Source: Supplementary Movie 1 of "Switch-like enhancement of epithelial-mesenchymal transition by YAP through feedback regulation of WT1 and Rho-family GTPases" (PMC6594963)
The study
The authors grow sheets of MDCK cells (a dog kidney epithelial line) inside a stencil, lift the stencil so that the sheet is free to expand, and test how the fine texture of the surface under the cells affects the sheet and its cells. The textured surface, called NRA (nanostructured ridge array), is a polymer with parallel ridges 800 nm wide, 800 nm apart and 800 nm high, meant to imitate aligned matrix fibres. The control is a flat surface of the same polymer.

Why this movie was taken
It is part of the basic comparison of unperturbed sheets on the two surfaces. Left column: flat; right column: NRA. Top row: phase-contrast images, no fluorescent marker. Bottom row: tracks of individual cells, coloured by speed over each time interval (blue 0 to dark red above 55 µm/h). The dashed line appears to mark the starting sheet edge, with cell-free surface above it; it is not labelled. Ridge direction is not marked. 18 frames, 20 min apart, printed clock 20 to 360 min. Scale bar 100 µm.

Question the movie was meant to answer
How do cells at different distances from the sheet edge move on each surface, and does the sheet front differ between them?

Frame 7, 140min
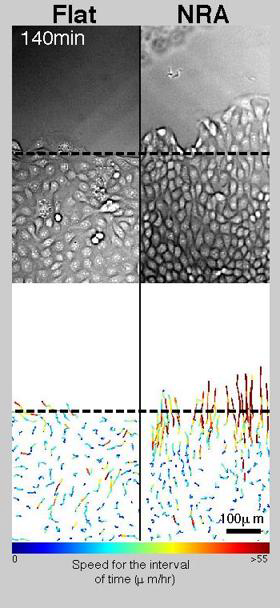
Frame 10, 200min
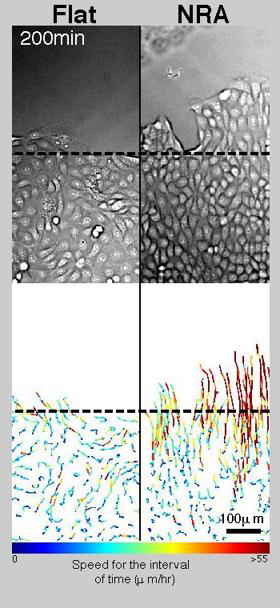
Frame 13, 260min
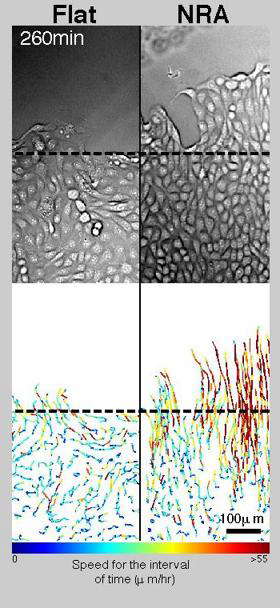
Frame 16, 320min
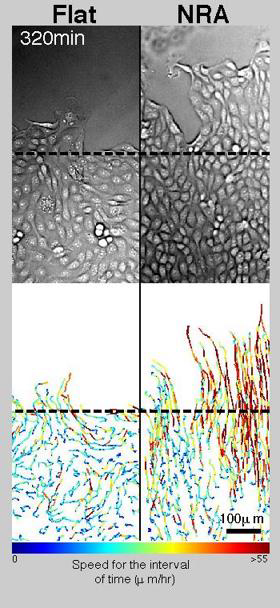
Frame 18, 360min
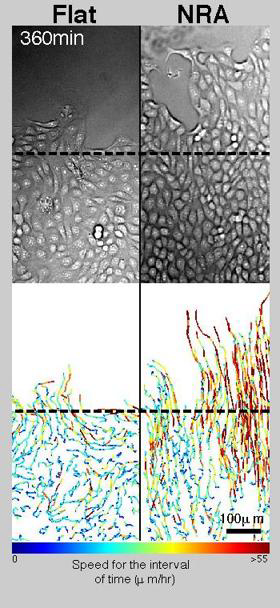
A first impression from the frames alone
The pinned notch is released while cells round up and divide at its base. Seen: the notch base creeps for hours, then moves about 30-35 µm between 320 and 360 min. Bright rounded or paired cells sit at or just behind the base from about 300 min to the end, and were not obvious there in the preceding hour. Known: mitotic cells round up, loosen substrate adhesions and alter tension at their junctions. Inference: a division in or next to a contractile edge could interrupt it or insert new cells, letting the arc relax. The order of events (rounding first, advance second) makes this more specific than a general weakening, but it is one notch.

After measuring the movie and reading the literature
Notch edge fades before nearby cell divides
In one notch of a spreading kidney-cell sheet, the stuck bottom moved about 32 µm while a cell divided just behind it, but the edge had already begun to creep and fade on one side before that cell rounded up, and it opened beside the dividing cell; what caused the opening was not tested.

Cause could not be tested here: this is one notch in phase contrast at 20-min steps.

When a kidney-cell sheet spreads over ridges, fingers run ahead and notches are left behind. The first reader saw one notch stay stuck, then jump as cells rounded and divided at its base, and proposed that division released the rim.

The events are real. The base advanced 11 px, about 32 µm, between 320 and 360 min, while debris on the bare surface stayed put and tissue behind moved only about 1-2 px per 20 min. One rounded cell appears behind the base at 300 min and is two bodies from 320 min. Movie 11 reuses this field; it confirms the course but is not a second notch.

The proposed cause fits poorly. The base had crept about 15-18 µm between 220 and 300 min. The dark rim just left of the deepest point faded from -132 at 200 min to -71 at 280 min, when no rounded cell was there. The first large step, from 300 to 320 min, was at that left corner (32 µm), while the edge over the dividing cell moved 2 px. The dividing cell sat one row back, behind a rim that stayed dark to the end.

My alternative is gradual weakening at one corner, then spreading of a flat cell. It has its own difficulties. The rim farther right also faded at 240-260 min and recovered without opening. The fastest movement does follow rounding. By a rough hand count, a division within 24-35 µm in an hour has about a 2-4% chance, uncorrected for choosing the event afterwards. A late push therefore stays possible.

Other fields give little help. In Movie 5, the one other stuck notch rose without a division at its base, by its sides meeting: 0 of 1. A second notch there advanced steadily with its dark rim visible and no division at its base, so neither division nor rim loss is needed for advance.

The paper shows actin and phosphorylated myosin concentrated in notches, but Figs 1 and 2 and Supplementary Figs 1-3 show no release, and text searches found no discussion of division at the edge. Cable breakage under pulling by followers and protrusion where cables are weak are known in MDCK sheets. What remains is one further example, with division at most an unproven helper. The unpublished 5-min images and many notches would decide it.

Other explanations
1. Division starts the release (first reader). FOR: rounded cell at 300 min precedes the fastest advance; it lies about 15-25 µm from the base. AGAINST: creep and left fading began before rounding; the cell is behind a rim that stays dark; the first large step is beside it. About 7%.
2. Division as late accelerator only. FOR: timing from 300 min. AGAINST: nothing decisive; untestable here. About 15%, can coexist with the main reading.
3. Coincidence. About 8 hand-listed new rounded bodies in 7 frames give a 1.6% chance within 24 µm in 60 min, 3.5% within 35 µm, 9% within 59 µm. This counts against pure coincidence, but is rough and not corrected for picking the event afterwards.
4. Geometry or zippering: the Movie 5 slot rose by its sides meeting; in Movie 1 the sides do not meet but the left flank flattens. About 18%.
5. Sheet flow carrying the base: tissue behind moves only about 1-2 px per 20 min.
6. Drift: excluded by static debris.

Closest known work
Nearest opened: PMC6110746. In MDCK sheets, forced pulling by a follower cell induces a leader and transiently breaks the peripheral actin cable. Same: rim opens and a flat front advances. Differs: imposed force; no passage on division returned.
PMC4510701 (opened): MDCK gaps; strong actomyosin cable at concave edges, lamellipodia where the cable is weaker, and cites that cable weakening stimulates lamellipodia. Differs: flat surface, designed gaps.
PMC10482382 (opened): actin cables at concave MDCK fronts, crawling at convex ones.
Abstract only: PMC12951602, divisions predicted to challenge an actomyosin tissue boundary in the fly embryo, not a free edge; PMC12527913, curvature and migration mode; PMC4696517, rounding MDCK cells push on confinement.
LEFT AS NEW: only one example on ridges of one-sided rim fading before a notch opens. The division link is unproven.

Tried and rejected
Free-space contour failed at 220 min and under-read depth; replaced by column walk and polar reading. Fixed-angle rim windows do not follow the same piece of edge as the notch moves, so I repeated the measure by distance from the deepest point at two thresholds; left fading held, and the reversible right-side fading was exposed. The automatic bright-body detector picked ordinary cells and skipped the dashed line; the chance estimate uses a hand list. Column walk in the Movie 5 slot was inconsistent, so Movie 5 is by eye. Template match of Movies 1 and 11 was poor (0.27); identity rests on the same debris, cells and division by eye. YAPKD notches: left stays, right creeps, no sudden release. ROCK-inhibited sheets seen only as spaced frames. One script failed on array shape.

